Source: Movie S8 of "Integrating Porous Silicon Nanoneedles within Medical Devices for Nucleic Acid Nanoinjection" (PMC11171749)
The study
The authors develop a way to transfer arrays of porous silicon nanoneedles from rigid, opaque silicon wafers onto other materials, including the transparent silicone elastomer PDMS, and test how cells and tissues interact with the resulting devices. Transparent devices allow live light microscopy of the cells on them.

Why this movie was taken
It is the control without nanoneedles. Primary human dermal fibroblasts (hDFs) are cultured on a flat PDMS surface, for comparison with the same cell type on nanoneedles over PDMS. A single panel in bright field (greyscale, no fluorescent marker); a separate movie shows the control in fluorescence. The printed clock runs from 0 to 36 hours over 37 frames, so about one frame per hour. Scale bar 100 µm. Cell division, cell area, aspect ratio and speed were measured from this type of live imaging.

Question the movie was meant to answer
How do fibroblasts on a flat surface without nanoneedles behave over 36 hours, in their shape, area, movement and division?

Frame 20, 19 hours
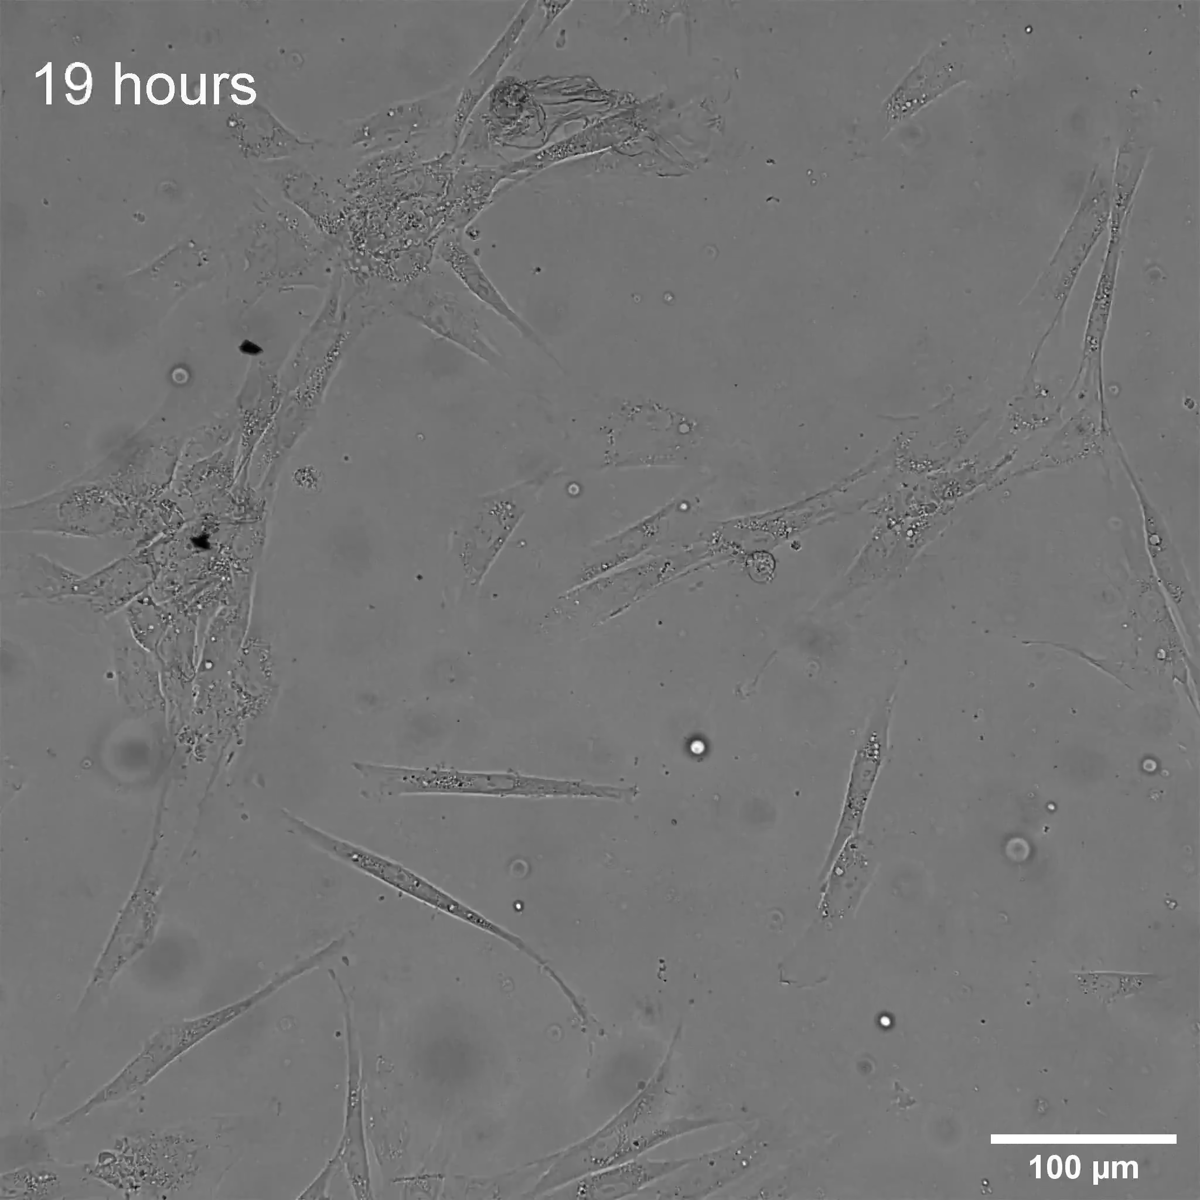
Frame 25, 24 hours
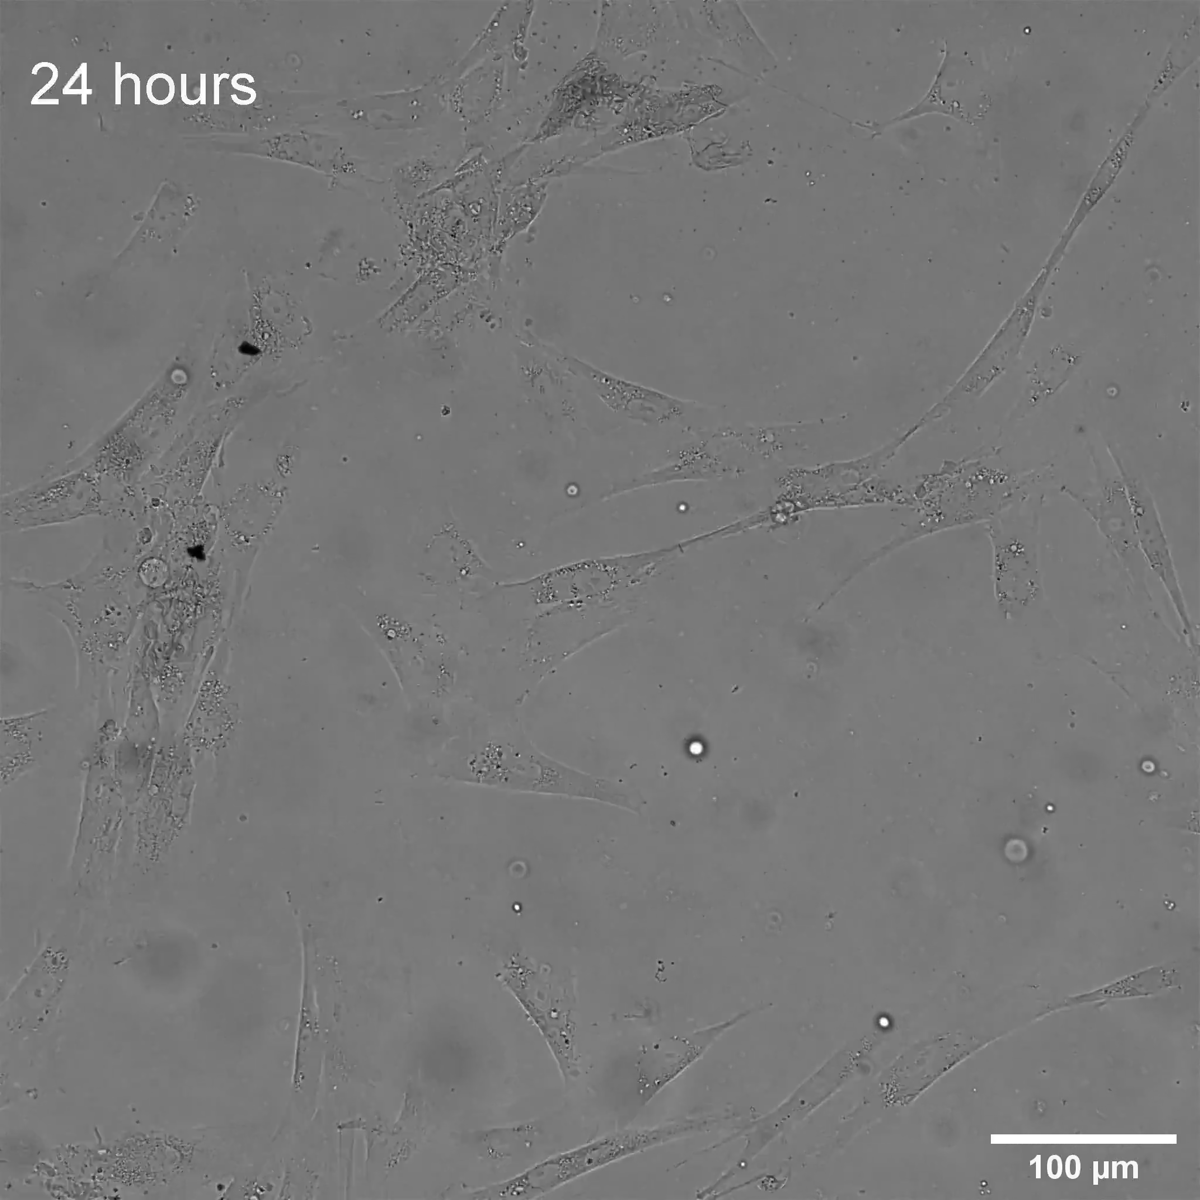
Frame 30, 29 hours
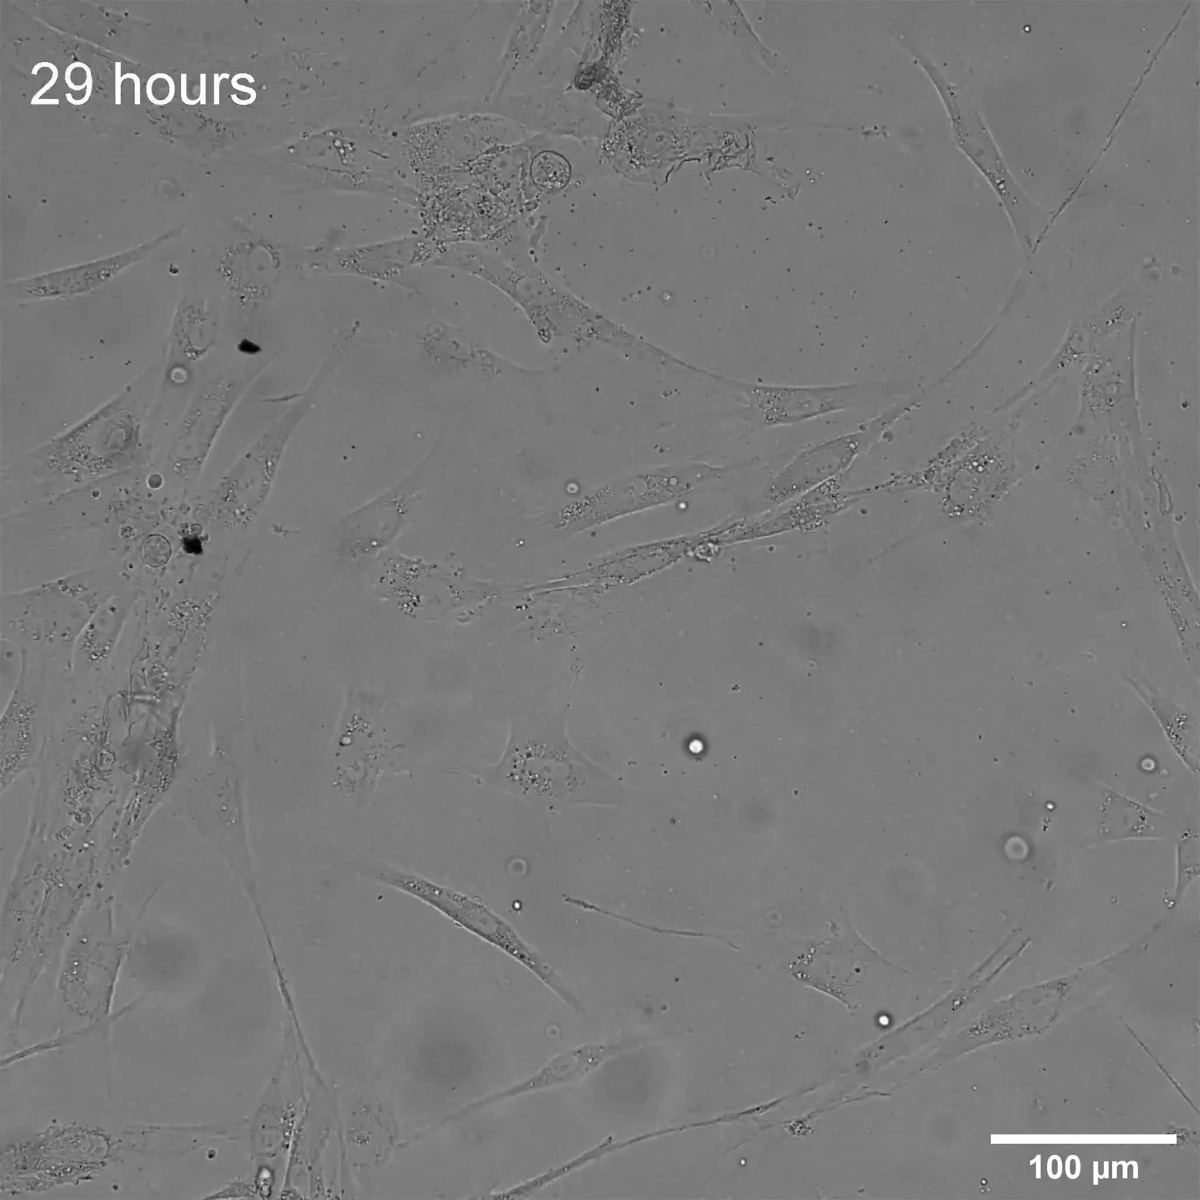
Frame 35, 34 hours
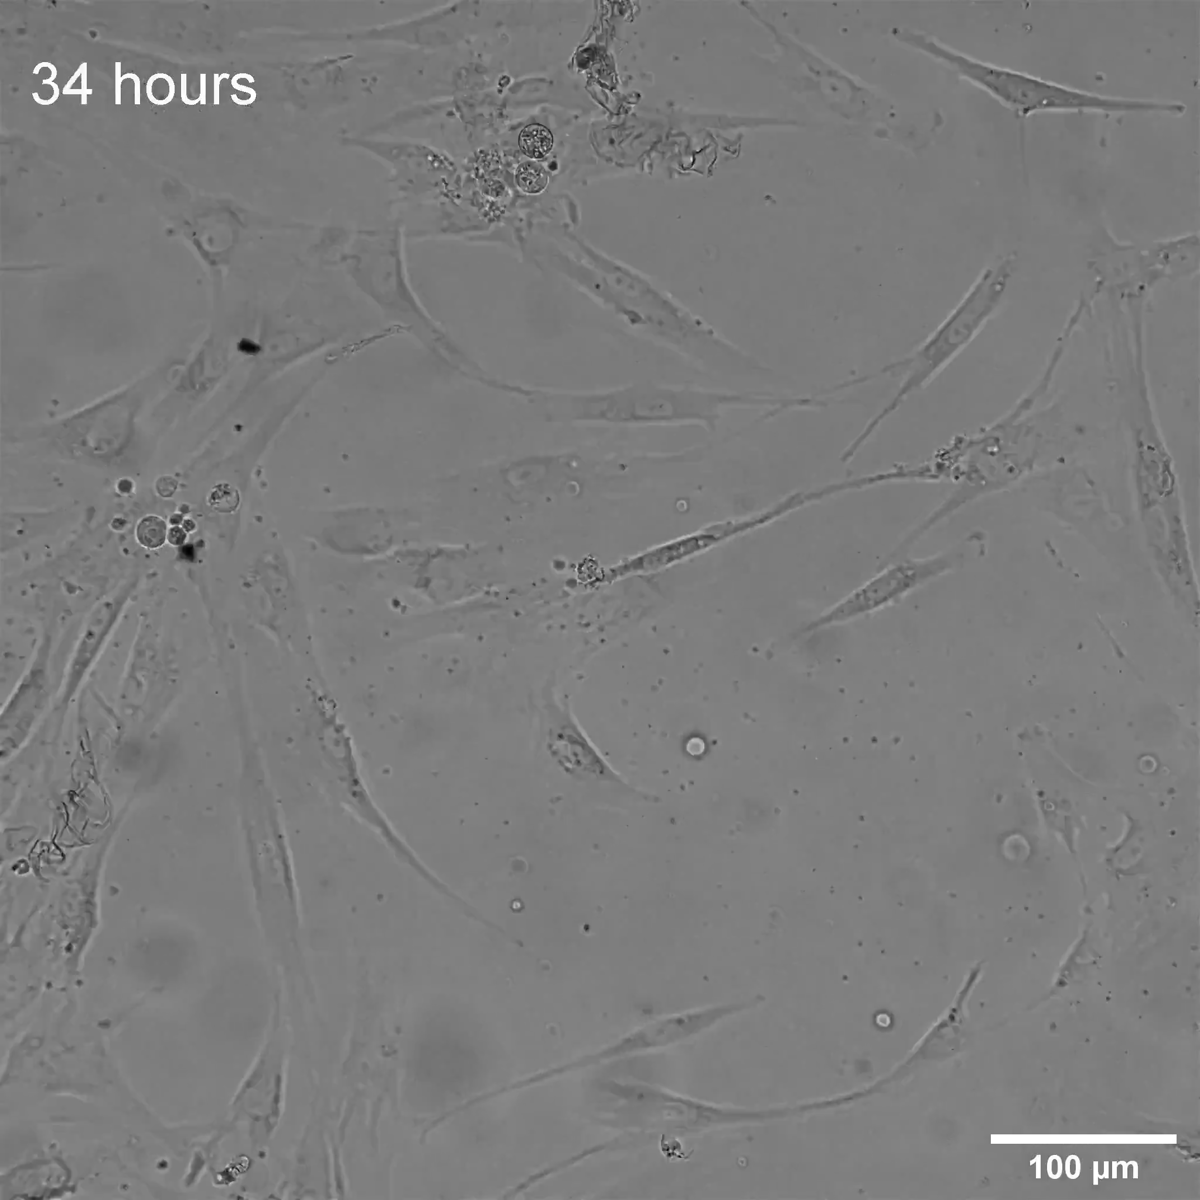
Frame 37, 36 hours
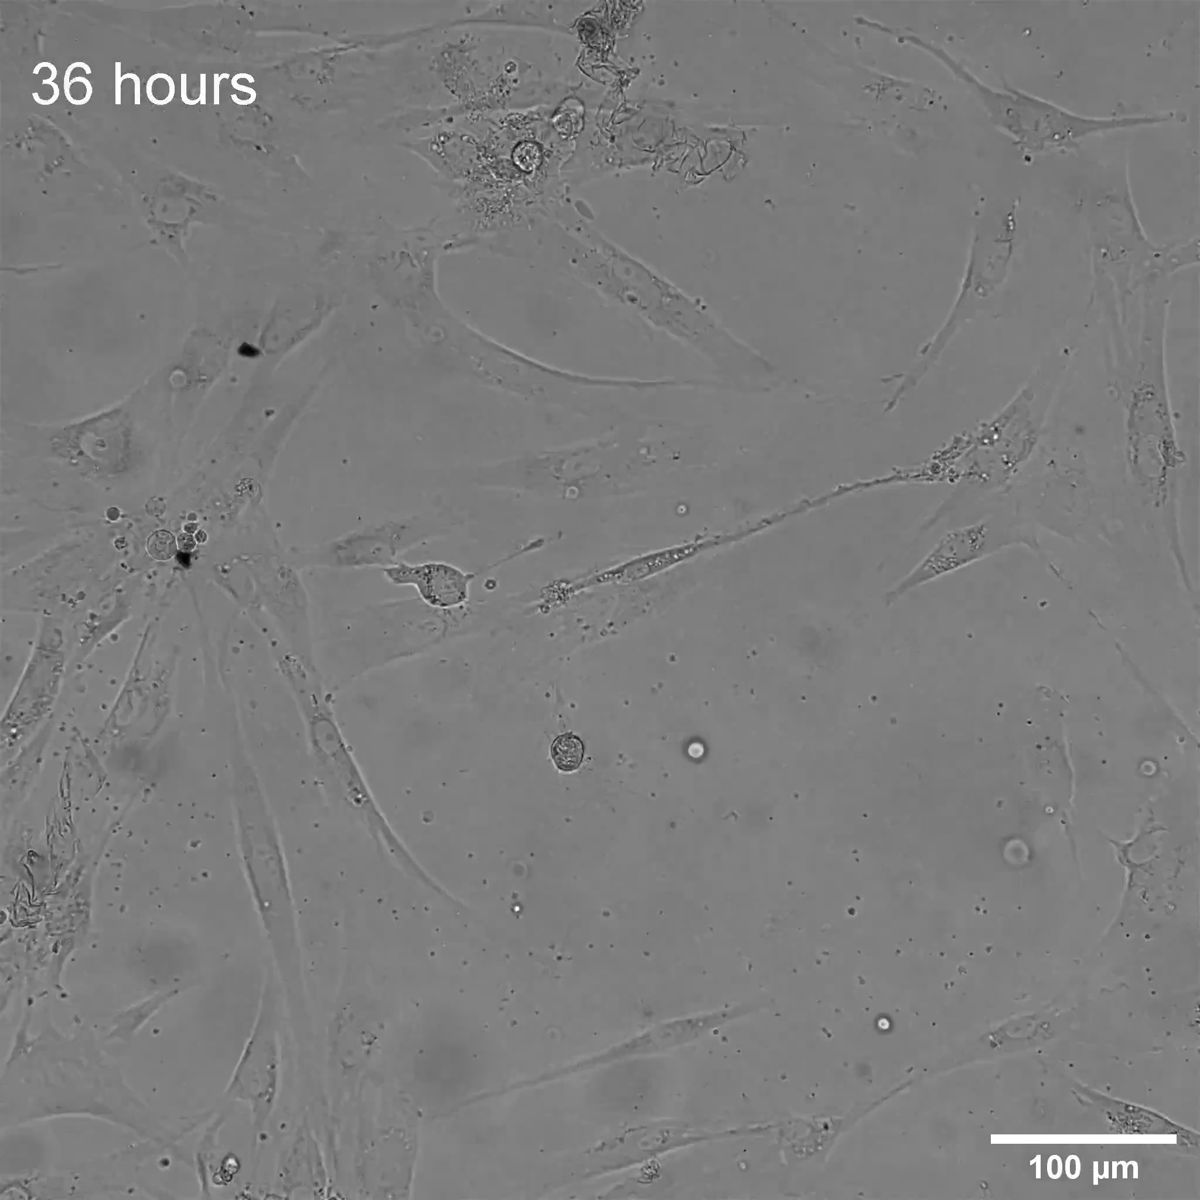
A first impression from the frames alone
A fibroblast seems to relocate its body by about 100 µm along its own process within the hour in which it rounds and divides. At 31 h the cell body sits at one end of a process more than 100 µm long. At 32 h the body is gone and a touching rounded pair lies near the far end. Fibroblasts normally round roughly where the body is, and ordinary travel in this field is tens of µm over several hours. If one cell is involved, mitotic rounding may have pulled the cytoplasm toward the last strong anchor, so adhesion geometry rather than body position chose the division site. This is inferred from two hourly frames, and identity rests on the paired fluorescence recording cited in the notes.

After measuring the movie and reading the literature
A skin cell jumped 125 µm before dividing
In one hour a single very long, thin human skin fibroblast lost one of its arms, moved its whole body about 125 µm along its other arm, and was dividing there, while two neighbours that later rounded up moved only about 8–12 µm.

One fibroblast on flat PDMS (1 of 3 clearly seen labelled roundings) divides about 125 µm from where its body was an hour earlier. What drove it could not be tested: there is no nuclear or adhesion marker and frames are hourly.

At 31 h the cell is a long spindle, about 240 µm tip to tip, with a thin process reaching right to an unlabelled neighbour. At 32 h spindle and left arm are gone, and a rounded pair sits at the right end of the former process, with a short tail still pointing that way. An hour later it is respreading, and by 34 h two separate cells are seen.

The first reader left identity open. Movie S9, the GFP channel of the same field, makes one cell very likely. The spindle's GFP is steady for five hours (87–94 thousand units), the pair has 110 thousand, the daughters together 85 thousand. The 19% rise is matched by other cells on rounding. The old site loses its signal and the new site gains it, while nearby cells are dim. A bead is stationary and the frame difference is ordinary. The GFP profile of the thin process was too faint to trace it to its tip.

Control cells in the paper average about 7 µm/h, with a top point near 16. The jump also reverses a leftward drift. Two results speak against a general or mitosis-specific rule. Two labelled cells rounding at 36 h shift only 8 and 12 µm; they looked shorter by eye, and their division was not seen. And at 17–18 h a labelled cell that does not round jumps 67 µm when its long arm breaks, so stretched fibroblasts can spring along their axis without mitosis.

The simplest account is that one arm released first and the cell gathered toward the end that still held. Position and tail are seen; adhesion, force and a mitotic trigger are inferred. That adhesion geometry 'chose' the division site is a hypothesis from one cell.

The source text, Figure 5, the searched supplement and Figure S26 do not mention this; Figure S25 was not viewed. The nearest opened paper describes mitotic somal translocation in human outer radial glia, a jump along the process at rounding followed by division. Dermal mesenchyme is reported to round and often lose projections, with rapid movement by the daughters afterwards. What remains new is one fibroblast example. Imaging long spindles every 2–5 min with nuclear and adhesion markers would separate mitotic gathering from ordinary recoil.

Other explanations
1) A different cell divided at the far end (0.03). Against: GFP vacates the old site and appears in matching amount at the new one; neighbours near the new site are dim and both still present in frame 33. For: the pair is 19% brighter, though other roundings brighten by 22% and 37%.
2) Ordinary crawling, then rounding (0.07). Against: more than 7 times the highest control speed point in the paper, direction reversed, and division must fit in the same hour. For: hourly frames hide the path.
3) Ordinary recoil of a stretched cell in interphase, followed by mitosis (about 0.35, overlapping with the best explanation). For: a non-rounding labelled cell jumps 67 µm when its arm breaks, and 2 of 3 roundings do not jump. Against: that cell stayed spread and left a fragment; here no left-arm remnant was noticed by eye and the jump ends in a dividing pair.
4) Loosely attached rounded cell swept by medium or pushed by a neighbour and caught at its tether (0.1). For: mitotic cells adhere weakly and the end touches a neighbour. Against: it lies close to the line of its own process; beads did not move.
5) Splicing, stage jump or missing frame (0.02). Against: beads fixed, frame difference normal, clock consecutive.

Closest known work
Nearest, PMC7467727 (opened): mitotic somal translocation in human outer radial glia, GFP-labelled dissociated cells; defined as the soma moving at least one cell diameter along the primary process at ≥20 µm/h, coinciding with rounding and ending in cytokinesis or prolonged rounding; called 'jump and divide' and 'unique to oRGs', with Rho–ROCK and myosin II cited (Ostrem 2014, not opened). Same: distance, net speed, and end in division. Differs: dermal fibroblast, two-armed spindle with no fixed primary process, loss of one arm, one event, coincidence with rounding not resolved. What is left as new: one example in a dermal fibroblast.
PMC7619237 (opened): elongated endothelial and other mesenchymal-like cells may fail to retract and divide isomorphically; others retract and round. The passages read do not describe a long body displacement.
PMC10553821 (opened): dermal mesenchymal cells round and often lose projections at mitosis; rapid displacement belongs to the daughters afterwards.
PMC7521479 (opened): spindle orientation and motion within mitotic cells, not relocation of the body.
PMC4910015, PMC9106588, PMC10104879, PMC10165398 (openings only): edge retraction, adhesion loss and retraction fibres. PMC5290330 (opening only): neuroepithelial cells retract basal processes at mitosis.

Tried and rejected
Drift and frame-gap checks found no artefact; phase registration on the fluorescence channel was unreliable because cells dominate it, so bright field and a bead were used. Automatic linking of all GFP objects gave a rough speed distribution with false links among dim fragments, so its maximum is not used. A texture detector for other bright-field divisions mostly returned granular cell bodies and was rejected, so the count of roundings covers labelled cells only and may miss others. A GFP profile meant to locate the process tip was at noise beyond about x 840: it did not confirm that the process belongs to this cell out to x 1030–1060; that rests on bright field and stretched images. Ten searches found no comparable fibroblast jump, but they cover titles and abstracts of open papers only.

